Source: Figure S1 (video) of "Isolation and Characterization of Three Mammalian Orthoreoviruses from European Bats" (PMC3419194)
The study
The authors inoculate Vero cell cultures with pooled organ homogenates from dead German vespertilionid bats to look for viruses, then characterise what they isolate by electron microscopy, sequencing, phylogeny and PCR of bat organs.

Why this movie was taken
It compares cultured Vero E6 cells (a monkey kidney line) with and without one isolate, mammalian orthoreovirus T3/Bat/Germany/342/08. Two dishes are shown side by side. Left: uninfected negative control. Right: cells infected at a multiplicity of infection of 0.1. Images are greyscale, with no fluorescent marker described; the contrast method is not stated. Cells were kept at 37°C and 5% CO2 in Opti-MEM without phenol red, on a Nikon TE2000-E microscope. One image was taken every 15 min for 72 h; each panel has a clock (h:min:s), reading about 0 in the first frame and 71:15 in the last usable one. The file has many repeated frames. No scale is given.

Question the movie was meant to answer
How do the infected cells look and behave over three days compared with the uninfected control?

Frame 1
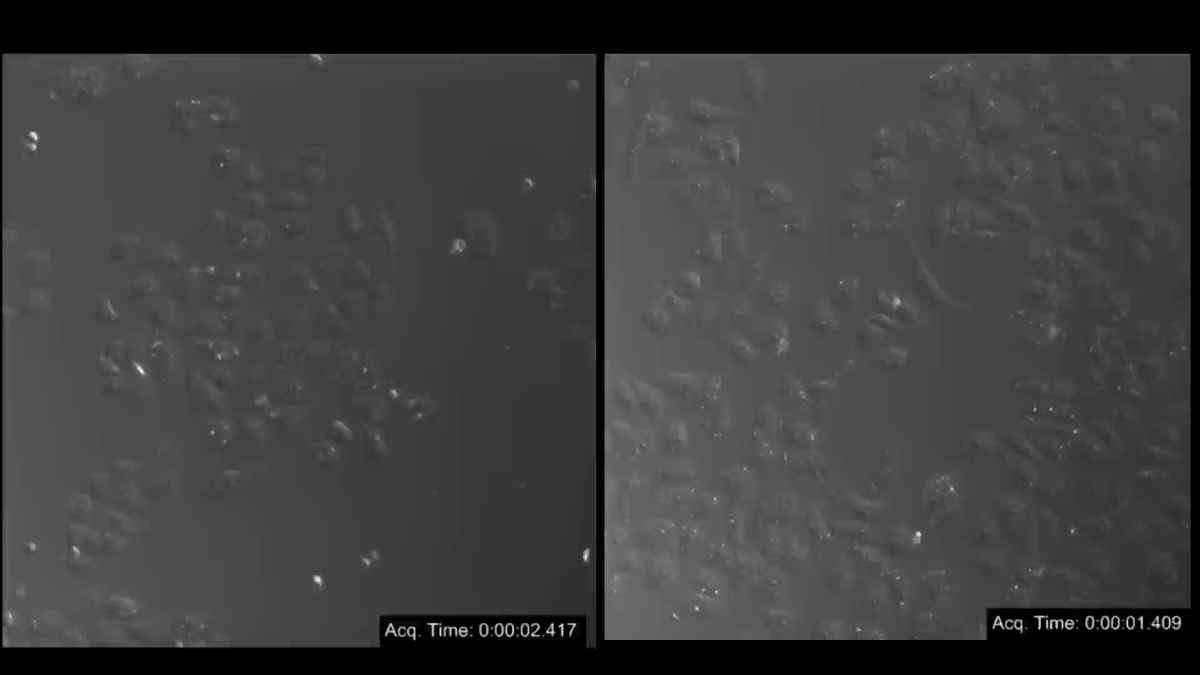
Both dishes hold Vero E6 cells, an adherent monkey kidney epithelial line that normally spreads on the substrate, crawls, divides and closes gaps until it forms a monolayer. Vero cells are known to lack type I interferon genes, so they cannot raise the usual interferon alarm in their neighbours, which makes them good hosts for virus isolation. The infected dish received a type 3 reovirus, a non-enveloped double-stranded RNA virus. In other work, such strains bind sialic acid and JAM-A, enter by endocytosis, are uncoated by endosomal proteases, replicate in cytoplasmic factories and often kill the cell. At an MOI of 0.1, only about one cell in ten should be infected at first, so widespread damage would require later rounds of spread.

At time zero the two populations look alike in health: most cells are flat and low in contrast, with a few elongated ones at free edges. The scattered bright, compact cells, present in both dishes, could be mitotic, poorly attached or dying. No viral effect is visible, nor expected yet. The cultures do not start equal, however: control cells form islands amid much bare substrate, whereas infected cells are denser and surround a cell-free gap. Later coverage must be judged against each dish's own start.

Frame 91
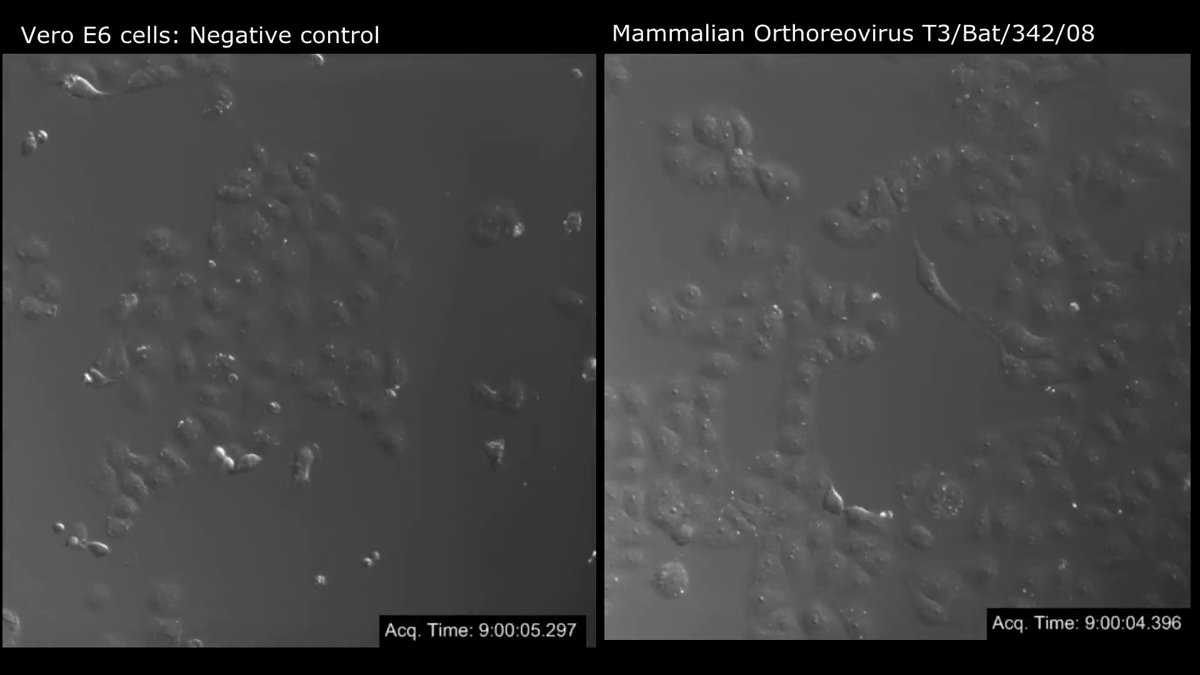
Both populations are reorganising as living epithelia, and neither shows a clear viral effect. In the control, the main island stays flat and cohesive while loose cells around it crawl and change shape. One below the island rounds at about 3:15 and is spreading again by 4:00, so a bright, compact shape need not mean death. A second spread cell there draws in to a spindle at 7:00, forms a sphere by 7:15 and is replaced by two or more bodies by 8:30, which fits mitosis.

The infected cells pull together into smooth-edged clusters and cords, probably through cadherin junctions and actomyosin tension, which leaves their central gap open with a cleaner rim. A spindle-shaped cell lengthens across the gap's upper edge and reaches the cells opposite. Nuclei and nucleoli look crisper, though focus may contribute.

Clustering is normal for epithelial cells, so it cannot be credited to the virus. In other work, reovirus is still in its first replication cycle around this time, so the few cells infected at the start may be making virus without visible damage.

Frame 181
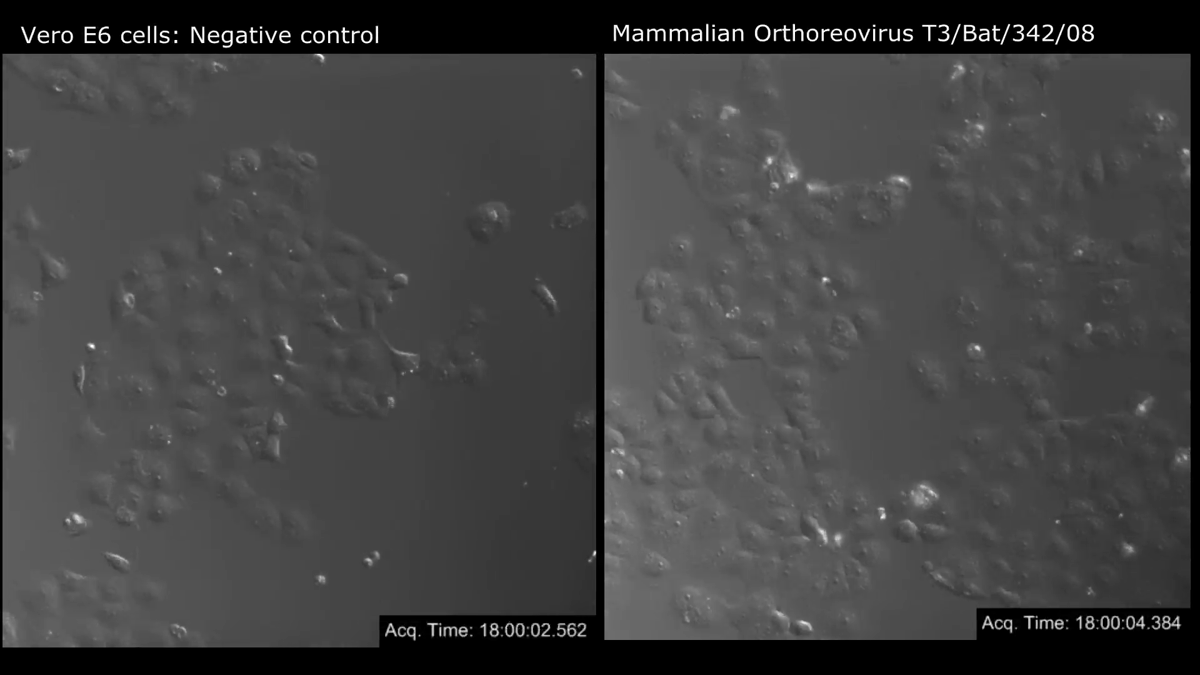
Control cells are consolidating and probably multiplying, while the infected culture shows its first candidates for cell damage among many still-active cells. The control island remains flat and cohesive, with spindle-shaped cells moving along its edge. The patches above and below it now hold more cells, through division, immigration or both.

In the infected dish, the large granular cell below the gap contracts into a bright, compact body by 12 h and has not respread by 18 h. That is far longer than a normal mitosis, so it is probably dying. Other bright cells accumulate along the upper cord. Reovirus-induced apoptosis is a plausible cause, since a first cycle could be finishing, but that cell was already granular at 9 h and ordinary death is possible.

Most neighbours still keep flat bodies and clear nucleoli. An elongated cell crosses the small side opening at about 16 h, and the opening then narrows; the main gap stays open, so motility persists without full closure.

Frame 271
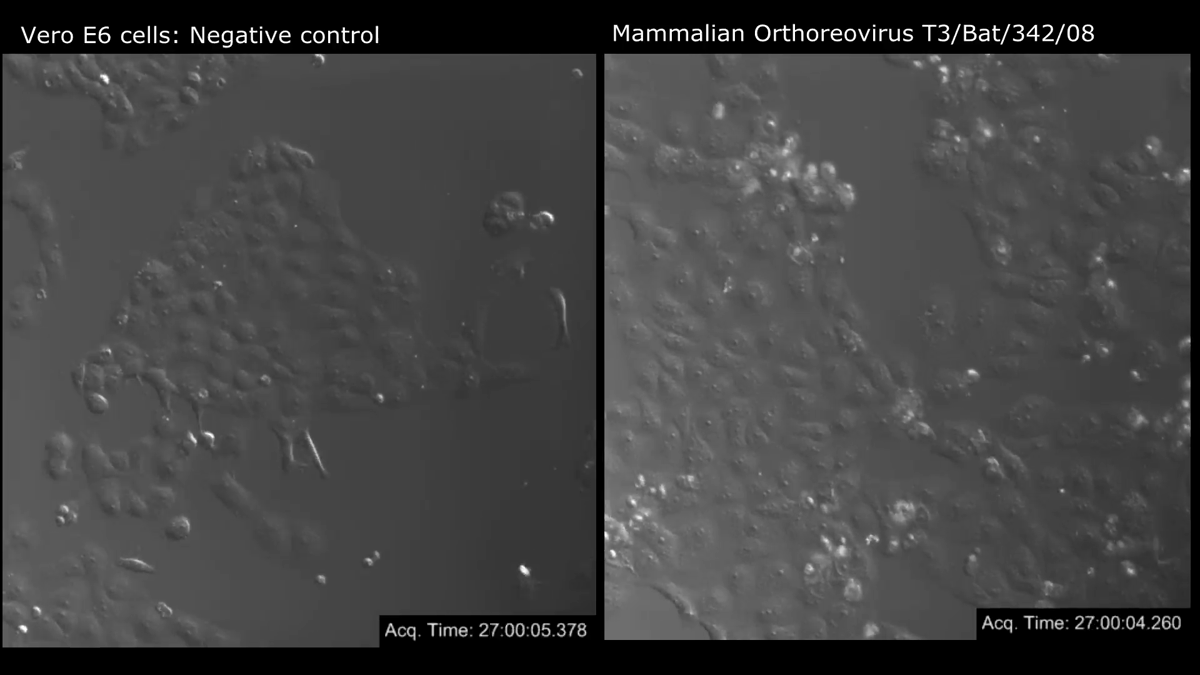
The infected culture now runs two processes at once: healthy cells keep building a sheet while damage gathers in foci. The side opening fills by about 21 h, and cells along the main gap elongate into a taut, cord-like margin that reaches a granular cell lying in the gap and bridges the lower gap by 25:30. Division continues too: one elongated cell at the left rounds by 24:30, is two spheres by 25:00, and both have flattened by 27:00, as after a normal mitosis.

Bright, rounded cells increase in the upper cord, along the bottom and toward the right, mostly after 24 h. The granular cord end gives way to a cluster of round bodies by 25:30, and the contracted cell below the gap still has not respread, strengthening the case for death. Reovirus-induced death, from first-round infections or early local spread, is probable but untested.

The control has only scattered rounded cells. Its island stays flat, sends spindle cells from its lower edge and pulls partly away from the patch below, so retraction alone is not a viral sign.

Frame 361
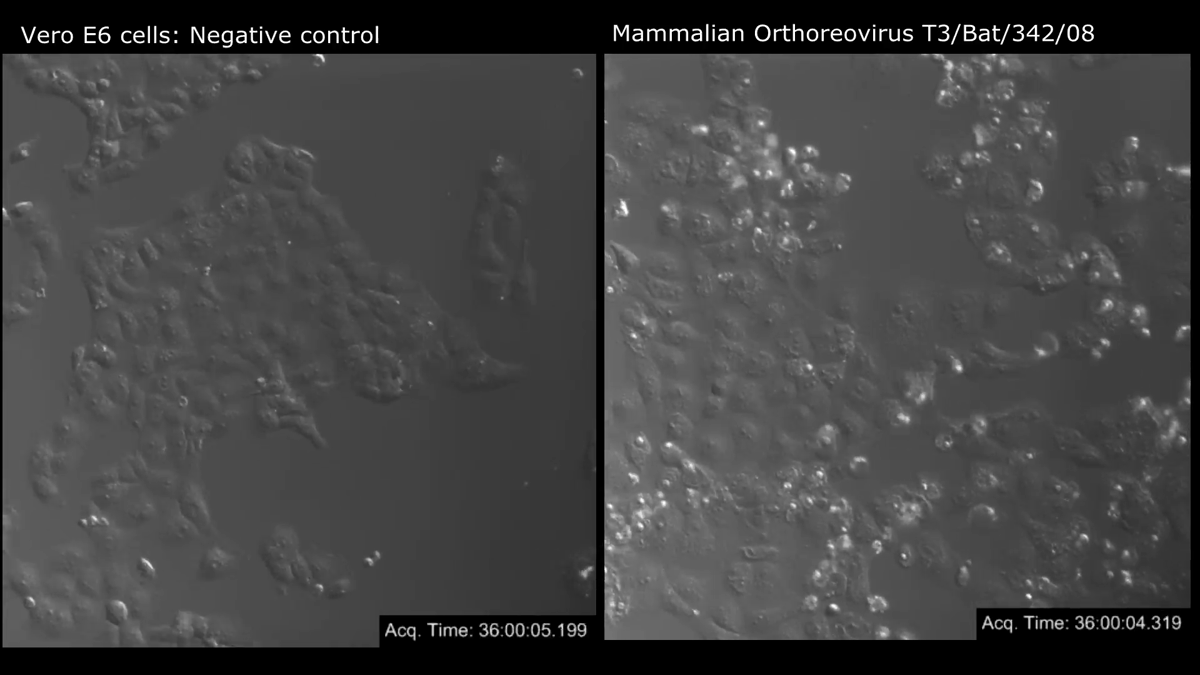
The infected culture has tipped from sheet building to sheet loss. Rounding, still patchy at 30 h, spreads after about 31:30 beyond the old foci: several cells beneath the upper cord round up by 33 h, and the layer to the right of the main gap retracts. One cell there is drawn into a bright, curved shape at 33 h, and by 36 h its neighbours have opened a new cell-free band. The cord along the main gap also loses its taut outline and turns granular.

This timing fits second-round infection of neighbours, with apoptosis probably dismantling adhesions and the cytoskeleton. Cells round individually, with no clear syncytia, as expected for mammalian reoviruses, which lack a fusion protein. Many cells at the left remain flat, so spread is incomplete.

The control argues against general culture stress: its island stays cohesive, and the rounded clump beside it respreads by about 30 h into a small, elongated colony.

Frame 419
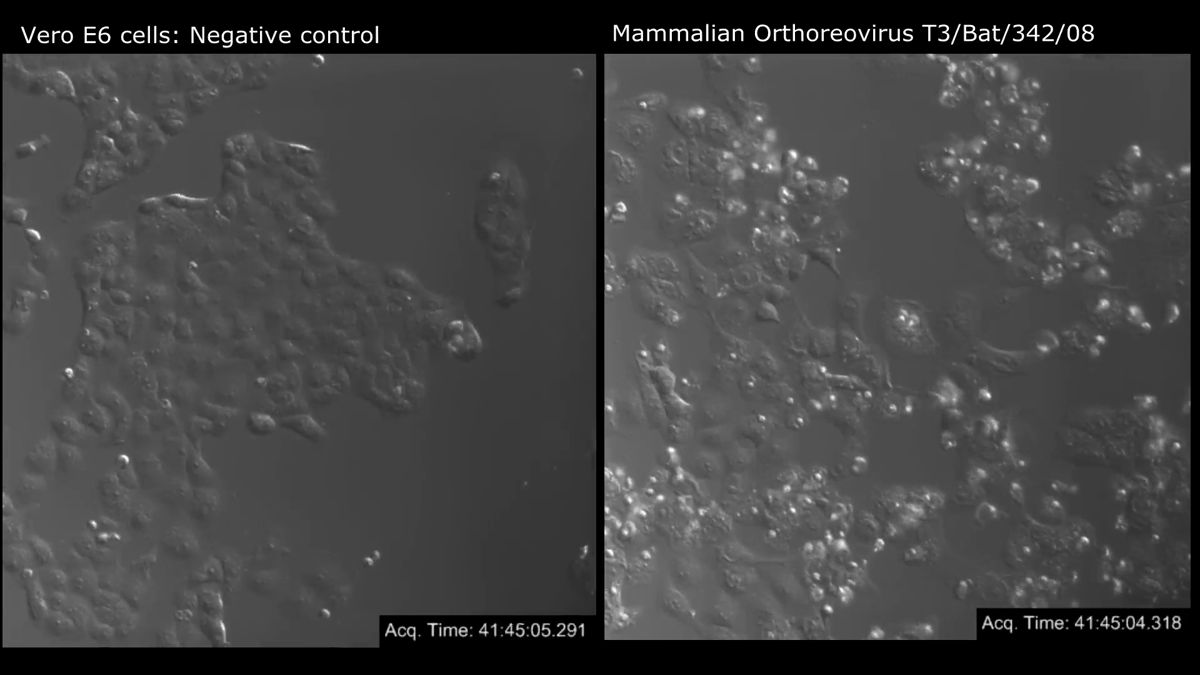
The infected culture is now losing the flat cells that had held out at the left, so damage is moving from foci into the remaining sheet. Until about 38:45 most of these cells stay spread. From 40 h they separate, and several shrink to narrow bodies trailing thin strands, probably retraction fibres left where the cell edge withdraws faster than its adhesions release. At the left margin, a few contract into a raised, ridged group by 41:45.

Damage also unfolds within single cells: a flat cell at the gap's edge gains a bright, granular centre between two successive images, 37:00 and 37:15, yet keeps a thin skirt for hours. Its interior thus appears to collapse quickly while its edge stays attached. In the curved cord opposite, flat granular cells condense into round bodies. Continued reovirus spread and cell death fit this sequence, though neither is measured.

Control cells still remodel reversibly. The island's pointed tip withdraws from beneath the small colony into a compact knob after about 37:30. At the colony's lower end one cell rounds by 37:15 and two bright bodies replace it by 38:00, probably daughters, which merge back into the colony.

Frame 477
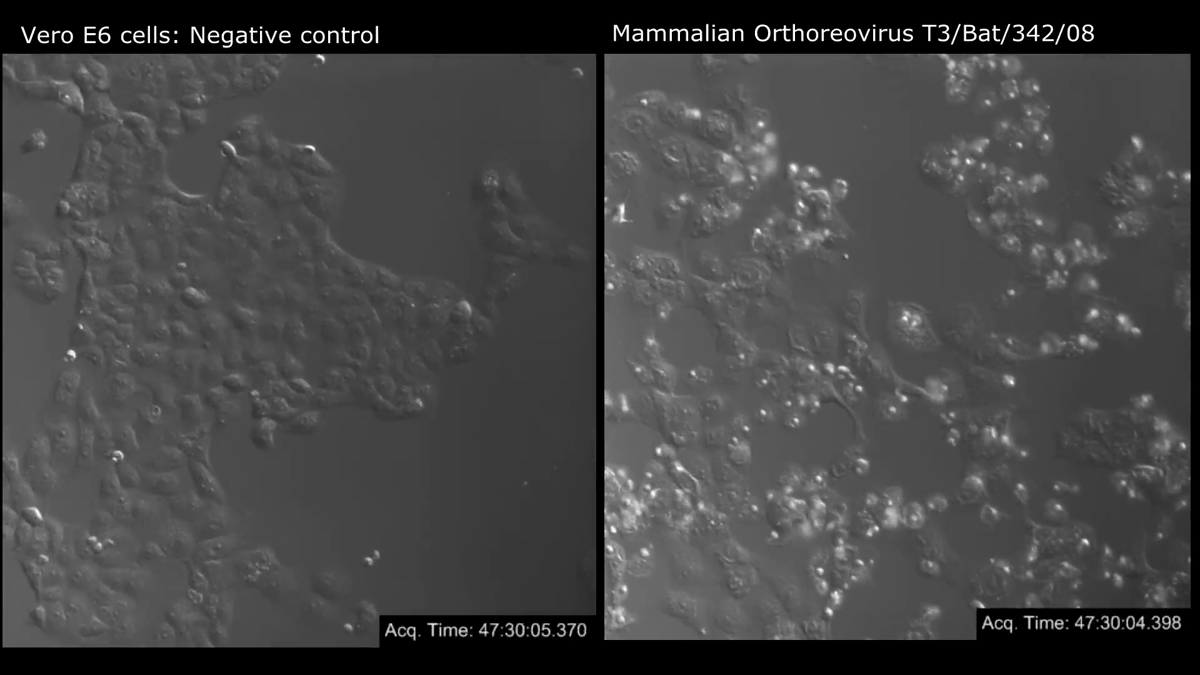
Surviving infected cells still pull, move and probably divide as the sheet around them breaks up. The layer between the left side and the lower foci splits, opening a rounded gap by about 44:45 that is rimmed by one thin, curved cell, probably held in tension between its remaining attachments. Above the gap, the upper cord gathers into a separate clump of round bodies. By 47:30 a granular mass has separated from the cluster below and hangs on a neighbour's long process, so weakened contacts may fail under pulling by living cells.

In the colony at the right, one cell rounds at 43:30, two bright bodies lie there by 44:30, and both have flattened by 45:30. That fits mitosis better than death. The ridged group at the left margin has also loosened and flattened, so its earlier contraction was not terminal.

The control does the opposite: its island and the upper patch close the strip between them and fuse between about 43:45 and 44:30. The small colony sends a process down from about 44:15 that meets the island's tip by about 47:00.

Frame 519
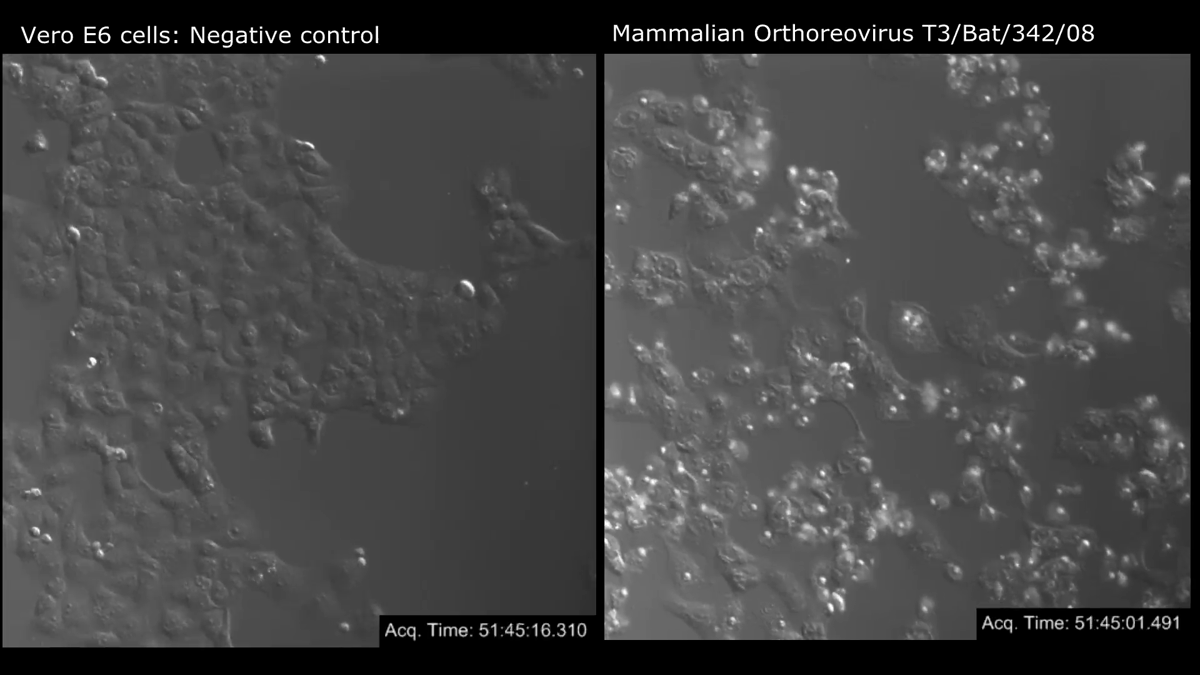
The infected culture has slowed: most cells that were going to round have done so, and the remaining damage falls on the last cohesive groups. The small colony at the upper right, already ridged and isolated, still had a thin skirt along its outer edge. By 50:30 that skirt has drawn into a taut bright band, which has parted by 51:00, and its ends pull back into the ridges by 51:45. Tension on a failing attachment probably snapped it. The larger flat colony below keeps its shape until about 51:15, then shows bright, compact bodies within it by 51:45. Late damage in such a group fits delayed reovirus spread, though neighbours' pull or lost anchorage could contribute.

Elsewhere, many damaged cells barely move: the bright-centred cell in the gap keeps its skirt, and the granular mass still hangs on the same process. Dying cells can thus stay attached for hours, so attachment is a poor sign of survival.

The control keeps remodelling as a living sheet. Upper-edge cells enclose its bay into a small round hole, and a rounded group on its left flattens. A small opening appears lower down, but with no wave of rounding.

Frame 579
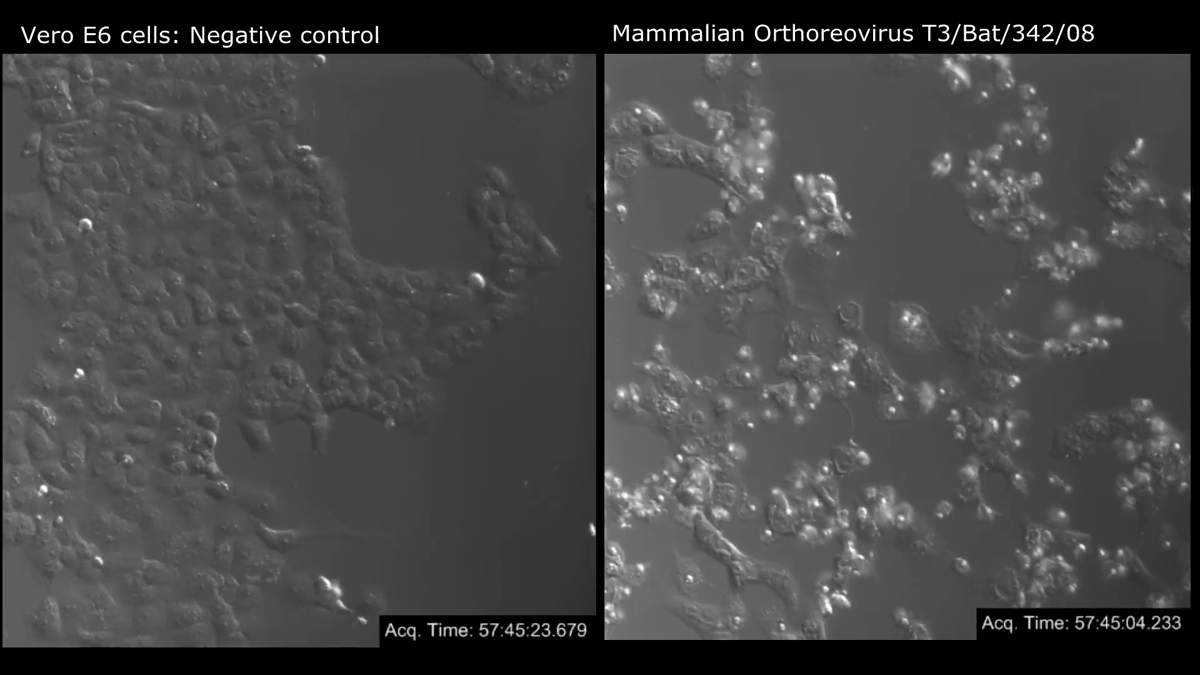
The infected culture is now dominated by remnants, whose few cohesive groups are drawing together instead of refilling the space vacated by dead cells. The upper-left group narrows into a thick ridge, and another raised cord forms among the lower-left cells, mostly after about 55 h. Actomyosin tension, no longer balanced by neighbours or firm adhesions, probably pulls them inward. The curved process between the central group and the cluster below it thins to a fine strand, as if stretched. Since an earlier ridge relaxed again, this shape alone does not prove death. A bright pair near the gap shrinks from about 57 h but stays in place, and the bright-centred cell still keeps its skirt, so clearance of damaged cells remains slow.

The control repairs similar interruptions: its round hole shrinks through 54:30 and is closed by about 55:30, the lower opening fills over much the same hours, and the island and lower patch become more continuous. Crawling, a contracting edge or division could contribute. A long process also extends from its lower margin, showing that edge cells remain active.

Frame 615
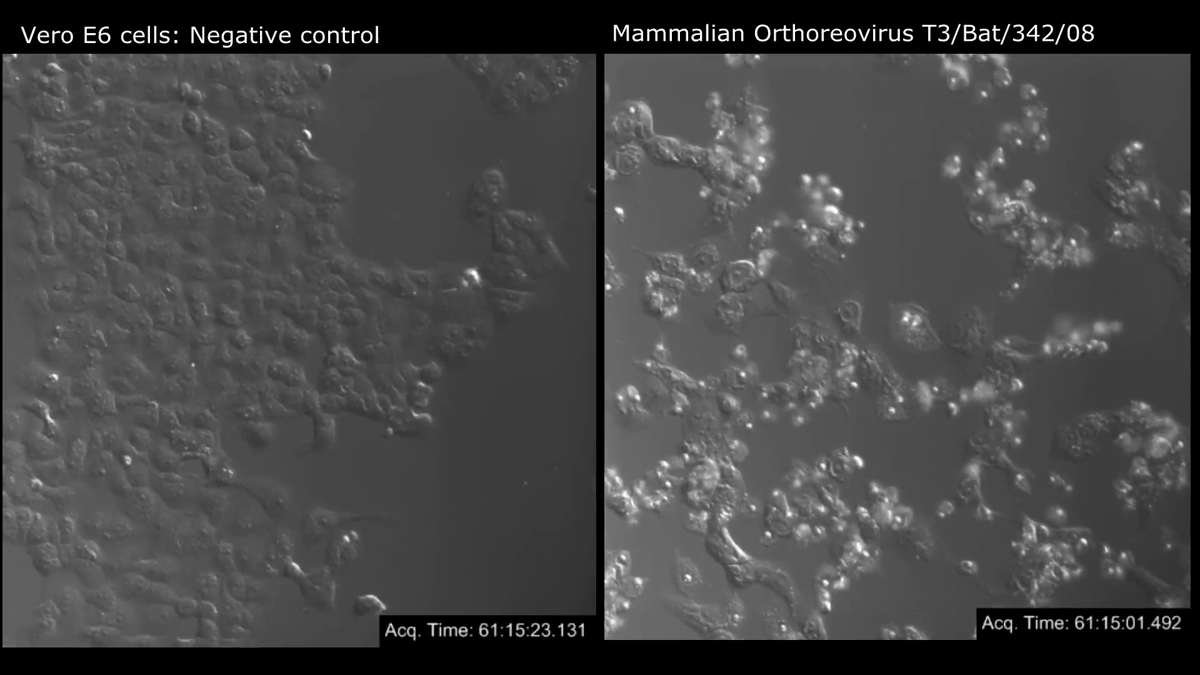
The infected culture is still fragmenting after its main wave of rounding, as the last mechanical links between groups fail or thin out. The curved process between the central group and the cluster below it fades at its lower half by about 59:30, leaving a short stub; the rest has broken or become too thin to follow. The granular mass was not on this process and stays against its own neighbour. The clump above the gap swells into separate, raised round bodies by about 61:00, perhaps late blebbing or secondary necrosis, though partial lift-off could look similar.

A few cells still change shape reversibly. One left of the central group rounds by 58:30, stays compact until about 60:00, then stretches into a spindle and has flattened by 61:00, so it is alive. The bright-centred cell keeps its skirt.

The control's lower margin advances as rounded and elongated cells spread into bare substrate, while the boundary with the lower patch flattens further. Its small outlying colony stays attached, remodelling without collapse.

